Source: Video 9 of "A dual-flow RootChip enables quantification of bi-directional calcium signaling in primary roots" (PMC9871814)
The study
The authors grow Arabidopsis thaliana primary roots inside a microfluidic chip with two inlets at each end of the root chamber, so that solutions can be delivered first to the differentiation zone (shoot side) or to the root tip. They film calcium in the root during exposure to salt (100 mM NaCl), a drought-mimicking osmolyte (20% PEG) or control medium.

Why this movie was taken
It is a control. A root of a 9-day-old plant receives only control medium (half-strength MS with 0.31 mM MES, no added NaCl or PEG) through both inlets, A and B, at the differentiation zone; flow was set to 20 µl/min. The plant expresses the calcium sensor G-CaMP3 (green, brighter when cytosolic calcium rises). Single panel, epifluorescence, 5x lens. The printed clock runs from 0 to about 179 s over 95 frames, about 1.9 s apart. The scale bar in the frames reads 200 µm (the caption says 290 µm).

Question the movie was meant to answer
How does the calcium signal in the root behave over about 3 min when control medium alone is applied at the differentiation zone?

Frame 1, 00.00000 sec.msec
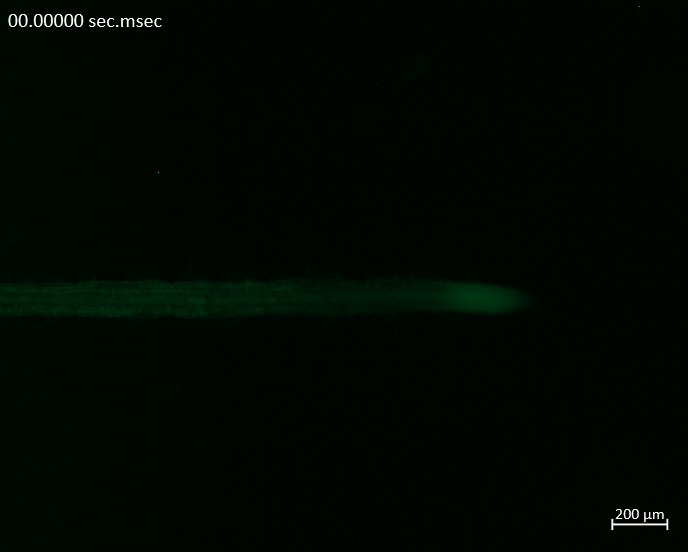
The root is at rest, with its calcium sensor glowing faintly and no local flare or travelling front, although one frame cannot exclude a change already under way. An Arabidopsis primary root is a developmental series: the cap shields a meristem of small dividing cells, their descendants elongate as vacuoles fill, and older cells differentiate, some growing root hairs. In plant cells generally, pumps hold cytosolic calcium near 100 nM against far higher levels in wall and vacuole, so channel opening by salt, osmotic stress or touch gives a rapid rise. G-CaMP3 reports it because calcium-bound calmodulin grips the M13 peptide and brightens the attached GFP.

The meristem shines most, a young stretch behind it is less than half as bright, and the older root brightens again in lengthwise streaks along its cell files. The dim stretch is mostly not elongating tissue: faint root hairs project along it to within roughly 0.4 to 0.6 mm of the tip, depending on which scale bar is right. Hairs mark epidermis that has largely finished lengthening, so the elongation zone is probably confined to the short hairless step beside the meristem. The brightness pattern probably reflects cytoplasm and sensor as much as calcium: meristem cells are packed with cytoplasm, whereas vacuoles squeeze it into a thin layer in expanded cells. A single-wavelength sensor cannot separate these, so change over time matters more.

With only control medium reaching the differentiation zone, the experiment asks whether flow, pressure or solution arrival alone disturbs calcium, the baseline against which salt and PEG responses must be judged.

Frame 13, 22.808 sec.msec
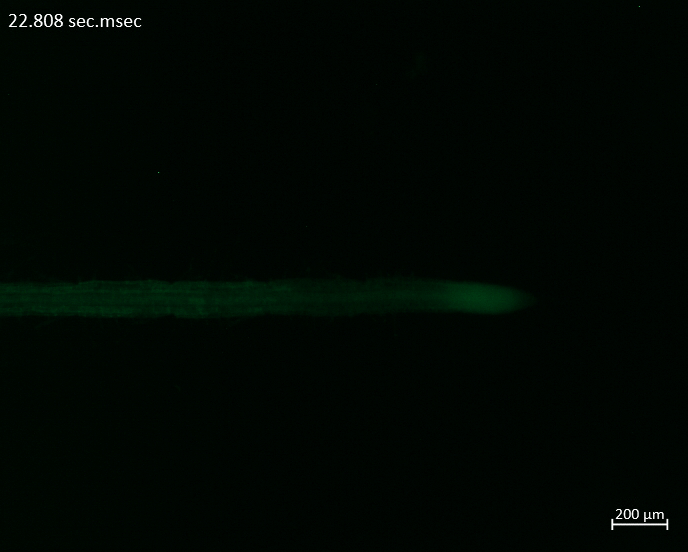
The root mounts no calcium response in these first 23 seconds: no flare starts or spreads from the differentiation zone, and the order of brightness between meristem, dim young zone and streaked older files is unchanged. The G-CaMP3 signal instead slips slightly everywhere, by about 2% in the meristem and 1% in the older files. Lamp drift alone would lower every zone by the same fraction, so gradual sensor bleaching is the likelier cause, although a small fall in resting calcium is possible.

In other work, a local salt stimulus sends a calcium wave through cortex and endodermis at up to about 420 µm per second, helped by the vacuolar channel TPC1 (PMC4894940). Stressed roots in this chip react more slowly: in the companion movies the older root first brightens after about 25 s in salt and nearly 50 s in PEG. Quiet over 23 seconds is therefore encouraging but early. The frames do not show when fresh medium reaches the cells, and this low magnification could miss brief transients in single cells.

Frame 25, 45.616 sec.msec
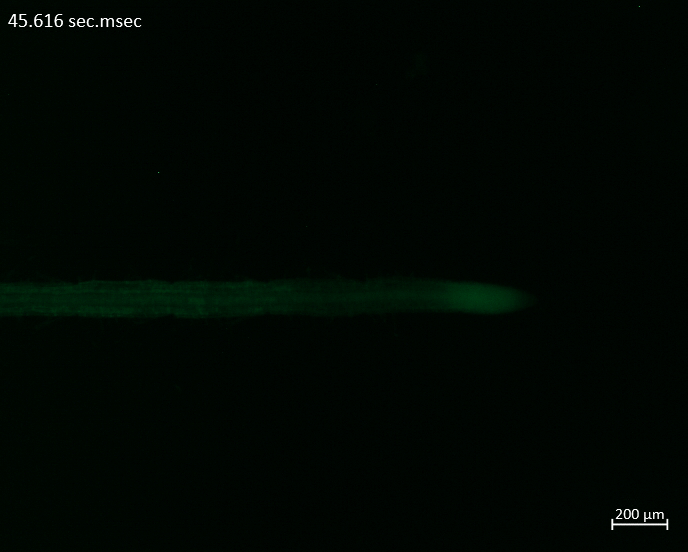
The root still shows no calcium rise between 23 and 46 seconds, either beginning in the differentiation zone or travelling toward the tip. The older files, where the medium is delivered, are the most telling place to look, and their streaks do not brighten. Pumps and exchangers are probably still balancing the small resting calcium leak into the cytosol.

G-CaMP3 goes on dimming slowly, by another 2% in the meristem and 1% in the older files. This smooth loss, without a front, fits bleaching of the sensor under repeated excitation. It also means that a calcium rise of only a percent or two, building over tens of seconds, could be hidden beneath it, whereas a stress-type response would not be.

The tip stays where it was, but this says little about growth yet: at a typical wild-type rate near 0.1 mm per hour (PMC10671601), 23 seconds would add less than a micrometre.

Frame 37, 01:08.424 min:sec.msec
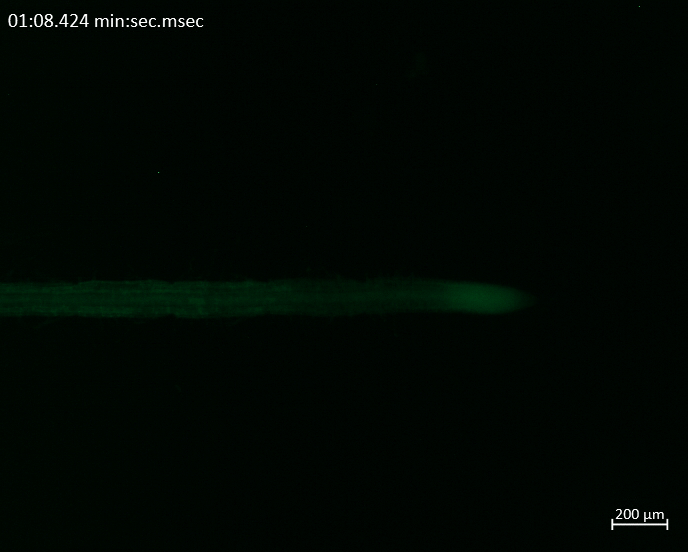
The root has still started no calcium response between 46 and 68 seconds: no brightening begins in the differentiated cell files or passes toward the meristem, while G-CaMP3 loses another percent or so in every zone. A wave is unlikely to have slipped through unseen. Where salt or PEG acts in the companion movies, raised signal persists for tens of seconds or longer after the front has passed, so some cells should still look bright.

By this time the older files of both those stressed roots have begun to brighten, which makes this quiet more telling than that of the first 23 seconds. The cells are probably neither mounting a delayed response nor recovering from one, because control medium brings no large ionic or osmotic change. A weak, slow calcium rise offset by sensor bleaching cannot be excluded, though it would have to stay below the loss in every zone.

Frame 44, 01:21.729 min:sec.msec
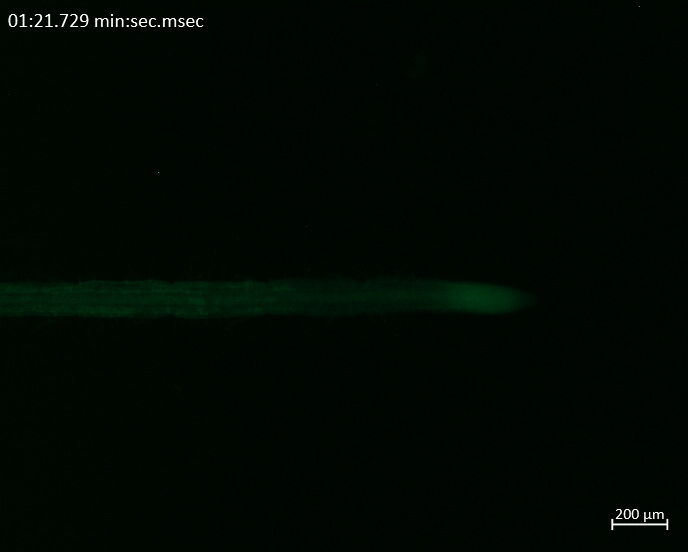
The root starts no calcium wave between 68 and 82 seconds, even though it brightens at the very end. Until about 80 seconds G-CaMP3 keeps slipping slowly. Then, within one 1.9-second step, older files, dim young zone and meristem all gain about the same amount of light, and the empty medium around them brightens too. A calcium rise must stay inside the sensor-bearing cells and should add most where sensor is plentiful, so this is most simply extra light reaching the camera, or possibly a change in the medium's own glow. If it marks a disturbance to the chip, the root has not yet answered it with a front.

A short patch in the older root, about the size of one cell or a few, stays nearly 20% brighter than its neighbours. A calcium spike would normally rise and decay within seconds to tens of seconds, so this patch more likely marks cells with more cytoplasm or sensor, or cells closer to focus, although a sustained local elevation cannot be ruled out. Its steadiness supports reading the lengthwise streaks the same way.

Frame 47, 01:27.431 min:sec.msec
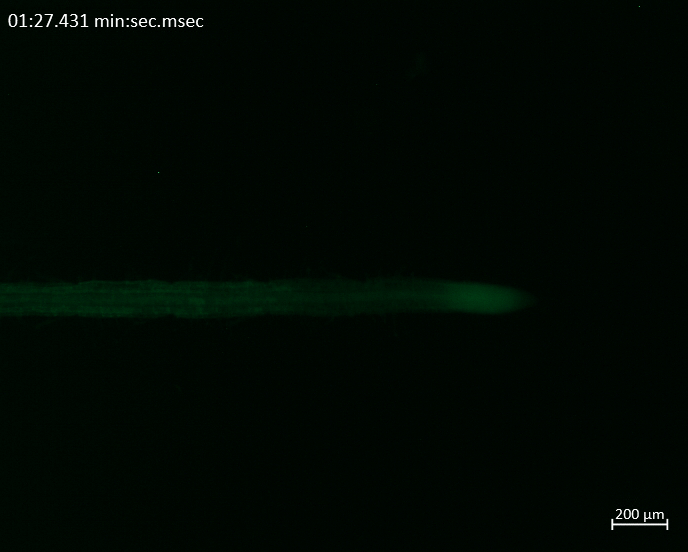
The root shows no calcium response of its own from 82 to 87 seconds. Its apparent brightness goes up and down by a few percent, but older files, dim young zone and meristem move together and in step with the empty medium, so this is an unsteady light level across the field and not calcium. The brighter patch in the older root persists without spreading, so it still looks more like a local difference in cytoplasm, sensor or focus than the source of a signal.

This short interval adds little on its own. In the companion stressed roots the front advanced along the older files at only about 10 µm per second in PEG and some 70 µm per second in salt, far below the fastest published salt wave, so a real response should unfold over many successive frames and not vanish in one. The root hairs are less informative. They project into the medium and probably feel the flow directly, yet they are so faint here that a brief calcium change within them could go unnoticed; the quiet baseline applies to the root body.

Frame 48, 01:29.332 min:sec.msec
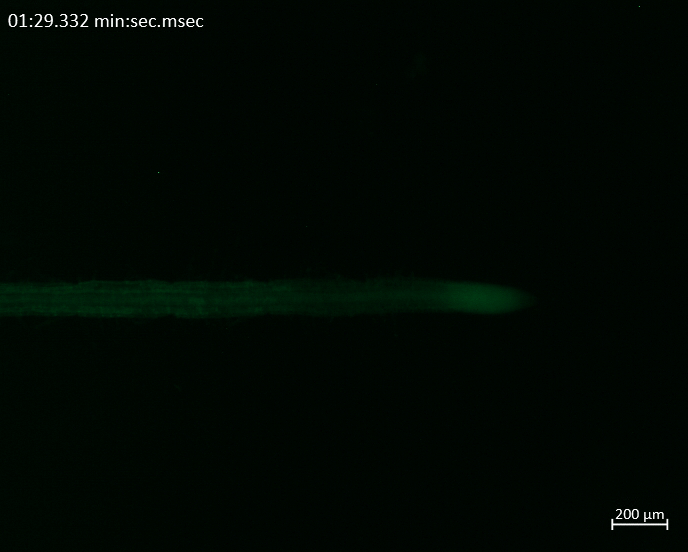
The root holds its resting calcium through this single 1.9-second step. The older files look slightly softer, but the dim young zone and the meristem lose about 2% as well, and the surrounding medium darkens with them. A real fall would need pumps and exchangers to clear calcium from every zone at the same instant, and would leave the medium unchanged, so the light level and not the cells probably shifted. The brighter patch is still confined to the same place.

A front at the fastest published salt speed would advance about 750 µm in this time, and one at the pace of the companion PEG root only about 20 µm, a few pixels at most. One step can therefore exclude only the fastest kind of wave. The cells are probably still exporting calcium as fast as it leaks in.

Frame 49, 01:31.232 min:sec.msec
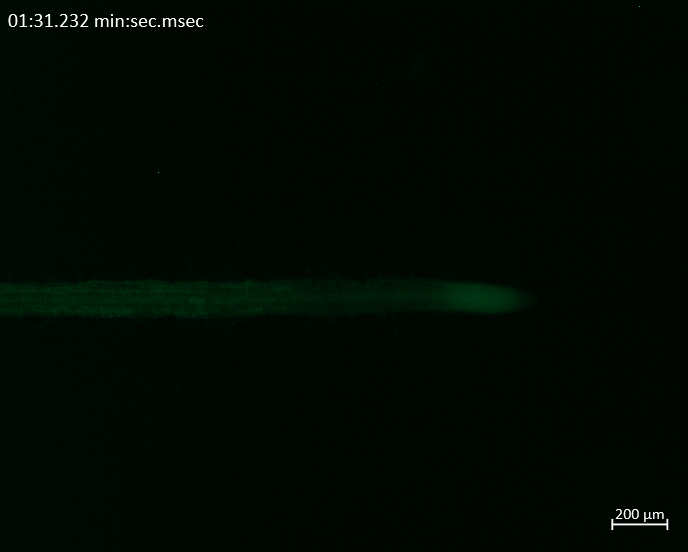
The root stays at its calcium baseline through another 1.9-second step. The apparent softening of the previous moment reverses completely: older files, dim young zone and meristem regain 2 to 3% together, and the medium brightens at the same time. A change that strikes every zone at once, extends outside the tissue and undoes itself in under two seconds is fluctuating light, not release and re-uptake of calcium. The brighter patch in the older root keeps its extent, with no brightening of its neighbours.

In other work, salt-triggered waves in Arabidopsis roots depend on the vacuolar channel TPC1 and the NADPH oxidase RBOHD (PMC6943698), and are thought to renew themselves from cell to cell, with calcium and reactive oxygen species each promoting further release. Nothing here suggests that this relay has started. In that work mechanical stimulation did not launch a travelling wave, so flow alone would not be expected to, although the movie does not show channel activity directly.

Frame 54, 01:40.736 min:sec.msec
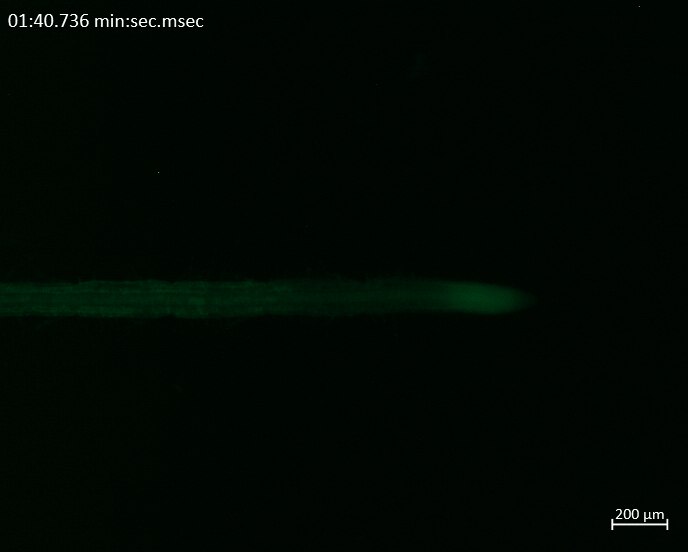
The root starts no calcium wave through these 9.5 seconds. Its brightness fluctuates by a few percent, highest near 97 to 99 seconds, but older files, dim young zone, meristem and empty medium rise and fall together, so the light level is still unsteady and no zone leads another. The brighter patch in the older root neither decays nor spreads. The fastest published salt wave would have had time to cross the visible root, whereas the slow PEG front of the companion movie would have covered only about 0.1 mm.

Two limits apply to this quiet. G-CaMP3 binds calcium half-maximally near 330 nM and cooperatively (PMC4630588), well above a typical resting level near 100 nM, so it reports large stress-type rises better than small shifts around baseline. Plant mechanosensitive responses are also often strongest when a force changes and can fade while it is held. If flow was already established, the quiet would show that these cells tolerate steady shear, but would not test its onset; the frames do not show when flow began.

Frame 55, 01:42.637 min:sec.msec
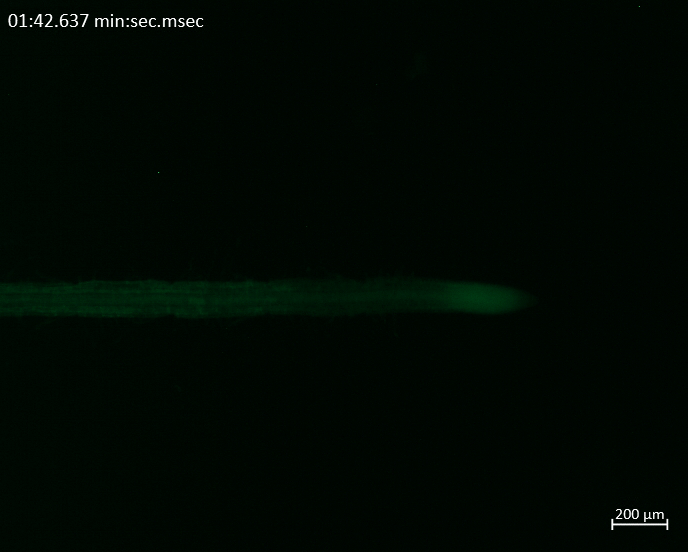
The root shows no calcium response in this 1.9-second step, although it looks fuller. The gain is not limited to the differentiated files: older files, dim young zone and meristem all brighten by 2 to 3%, with no leading edge, and the empty medium brightens as well. A response started by arriving medium would more likely begin in the first cells reached, spread from there, and leave the surroundings dark. Even a simultaneous rise in all cells could not brighten medium that carries no sensor, so light from outside the cells explains the change better.

The brighter patch keeps its place and extent, so its cells are still not passing a signal to their neighbours. Calcium leak and export are probably still balanced in the cells receiving control medium.

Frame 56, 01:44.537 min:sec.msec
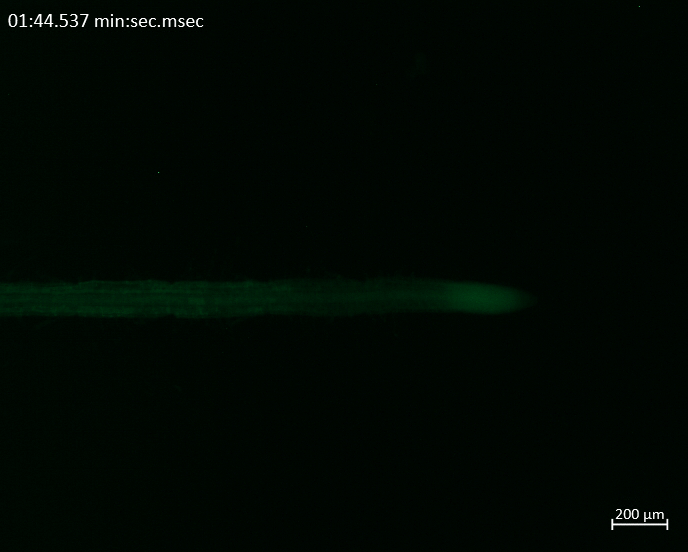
The root remains at its calcium baseline. The fuller G-CaMP3 signal of the previous moment is gone: older files, dim young zone and meristem each lose 2 to 3%, and the medium darkens with them, so the gain and its loss belong to the light reaching the camera and not to the cells.

The timing agrees. G-CaMP3 itself releases calcium well within a second, so it could follow a quick fall, but the cells' pumps and exchangers would have to clear a tissue-wide rise in every zone at once. In the companion salt and PEG roots, the raised signal lasts for tens of seconds to minutes. The brighter patch still does not spread to its neighbours, so the cells receiving control medium give no sign of starting a signal.

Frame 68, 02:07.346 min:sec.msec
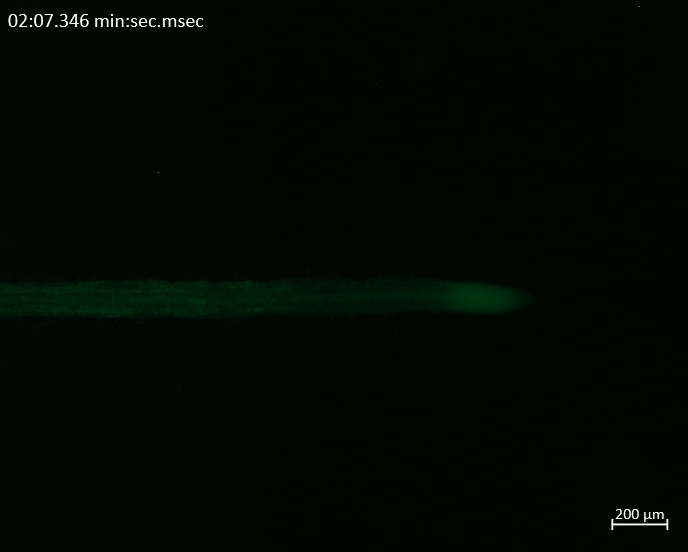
The root starts no calcium response past two minutes. From 104 to 127 seconds the light level in the surrounding medium has steadied, and with it the root: G-CaMP3 only slips by about 1% in the meristem and somewhat less in the older files, the slow, frontless loss expected of a bleaching sensor. The persistent brighter patch also stays confined, so it still gives no sign of seeding a signal.

The root's width adds a clue: it holds to within about 1%, as expected if the medium draws little water from its cells, although small turgor changes would be missed at this magnification. In other work, hyperosmotic stress opens calcium-permeable OSCA channels, probably through membrane tension (PMC6265326), and sodium binding to membrane sphingolipids (GIPCs) helps trigger calcium entry. Half-strength MS contains very little sodium and is far less osmotically challenging than 20% PEG, so the control medium probably engages neither route strongly, leaving calcium leak and export balanced.

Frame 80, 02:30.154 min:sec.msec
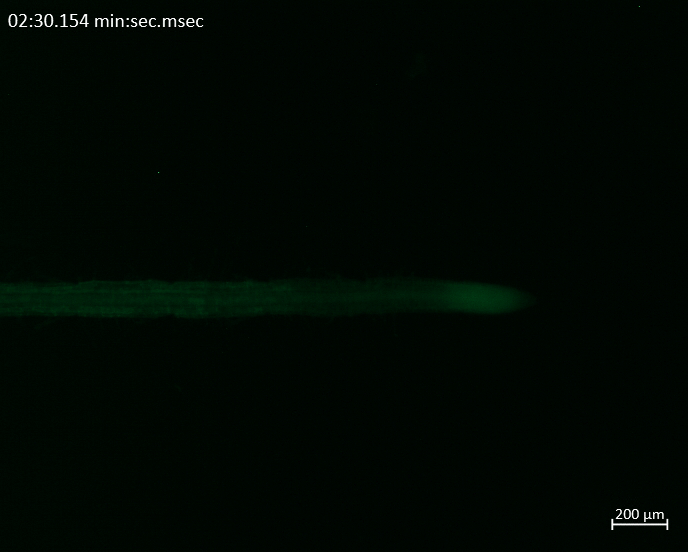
The root shows no calcium response at two and a half minutes. From 127 to 150 seconds, G-CaMP3 loses another percent or so in the meristem and the dim young zone and slightly less in the differentiated streaks, smoothly and without a front. Fading in every zone, fastest toward the tip, is the same trend as in the first minute and most likely continued bleaching. The brighter patch also stays put.

Tissue depth matters for how far this quiet extends. In other work, the salt-triggered wave in Arabidopsis roots travels mainly through the cortex and endodermis (PMC4894940), beneath the epidermis. Epifluorescence gathers light from several layers at once, so a strong wave in those inner cells should still brighten the older root, though blurred. None appears, so the inner layers have probably not been recruited either. A weak rise confined to one layer could be diluted by steady signal from the others, so the movie supports tissue-scale quiet better than silence in every cell type.

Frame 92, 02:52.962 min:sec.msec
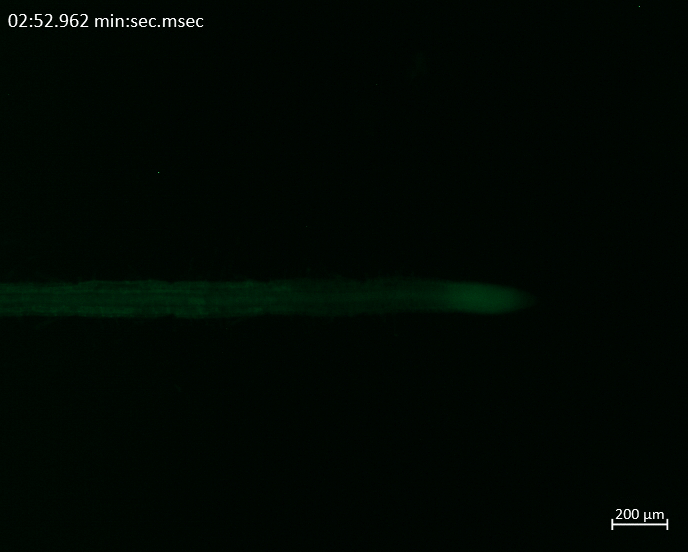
The root still starts no calcium response from 150 to 173 seconds. G-CaMP3 continues its slow fading, by a further percent or so in the meristem and slightly less in the older streaks, with no front. The brighter patch fades with its neighbours, keeps its lead of nearly 20% and does not spread.

This quiet is unlikely to reflect a shortage of calcium outside the cells. Standard half-strength MS contains about 1.5 mM calcium, roughly ten thousand times the typical resting cytosolic level, and the negative membrane potential adds to the inward pull. Most entry channels are therefore probably closed, with pumps and exchangers removing the small leak.

Nearly three minutes without a wave supports the view that control medium alone does not provoke a large response in this root. Comparable G-CaMP3 roots in the companion movies do respond in this chip: older cells brighten to roughly 1.7 to 2 times their starting signal in 100 mM NaCl and up to about 2.2 times in 20% PEG. The assay can therefore show a response, although this particular root was never challenged.

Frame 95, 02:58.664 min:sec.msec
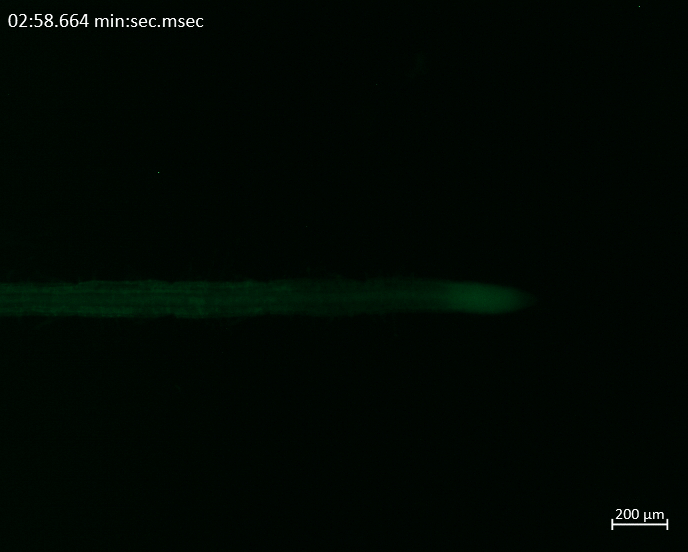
The root ends the recording without having raised its calcium visibly. Over these last 5.7 seconds G-CaMP3 is essentially unchanged in meristem, dim young zone and differentiated streaks, and no front moves. The brighter patch stays confined to the same place.

The quiet also bears on the imaging light. In other work, phototropins activated by blue light raise cytosolic calcium in Arabidopsis (PMC4915525), and exciting this sensor exposes the root to blue light. Repeated exposure has not built up a visible response; its clearest trace is the slow loss of signal, about 9% in the meristem and 5% in the older files since the start. A response triggered before the first frame would have been missed.

The root has also not grown measurably. Its tip has advanced by less than about a micrometre in three minutes, whereas a typical 0.1 mm per hour (PMC10671601) would have added about 5 µm. Together with root hairs so near the tip, this suggests that the root is elongating little or not at all. Its calcium export has probably kept pace with leak despite medium delivery and illumination, which supports attributing a large wave in matched salt or PEG roots to the added solute, but one quiet root cannot show how often spontaneous signals occur.

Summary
An Arabidopsis root keeps cytosolic calcium low by pumping it into the wall space and vacuole. Salt, osmotic stress or touch can open channels, and in other work the salt-induced rise travels from cell to cell as a wave. G-CaMP3 brightens when calcium binds its calmodulin.

Here the root showed no calcium rise from 0 to 179 s. The meristem was brightest, a young zone already bearing root hairs was dimmest, and the older files were moderately bright and streaked; this order never changed. Two slow or sudden changes occurred, and neither looks like a calcium response. G-CaMP3 faded smoothly, by about 9% in the meristem and 5% in the older files, probably through bleaching. Between about 80 and 105 s the whole field became a few percent brighter and unsteady, in every zone and in the empty medium at once, after which it stayed at the raised level; this was light from outside the cells. The root did not shrink or swell. Its cells were therefore probably matching calcium export to leak, and control medium probably brought too little ionic, osmotic or mechanical change to open many channels. Channel and pump activity were not seen directly.

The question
With control medium alone at the differentiation zone, the root shows no flare, wave or sustained calcium rise for about 3 min; corrected for the field brightness, no part of the root body rises more than about 1% above its starting level. The companion movies show that the assay can respond: older cells brightened about 1.7 to 2-fold in NaCl, starting after roughly 25 s, and up to 2.2-fold in PEG, starting near 50 s. The second control, with medium through the other inlets, also shows no burst. The movie therefore answers clearly for large, tissue-wide responses in this root. It answers only partly for changes of a few percent, which bleaching could hide, and for single cells or root hairs. Flow onset is not visible, and one root cannot establish how often spontaneous signals occur.

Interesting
1. Control medium is not always silent. In other work, a drop of half-strength MS raised calcium in G-CaMP3 roots, probably through touch or hypo-osmotic shock, and pretreatment with the medium dampened it (PMC7503278); in another study control solution gave no rise (PMC6943698). This root's quiet may mean that it was already adapted to the medium and flow (moderate confidence). Filming a stopped-to-flowing transition in an unadapted root would test this.

2. The root is hardly growing. The tip advanced less than about 1 µm in 3 min, where a typical 0.1 mm per hour would give 5 µm, and hairs stand within about 0.4 to 0.6 mm of the tip (fairly confident for this interval). Tracking over 30–60 min, with and without flow, would show whether age, the chip or imaging slows it.

3. A patch of older cells stays nearly 20% brighter than its neighbours throughout. It could mark more sensor or cytoplasm, better focus, or sustained high calcium. I am confident that it persists, but not of its cause. Confocal imaging with a cytosolic reference, followed by a salt pulse, would separate these.

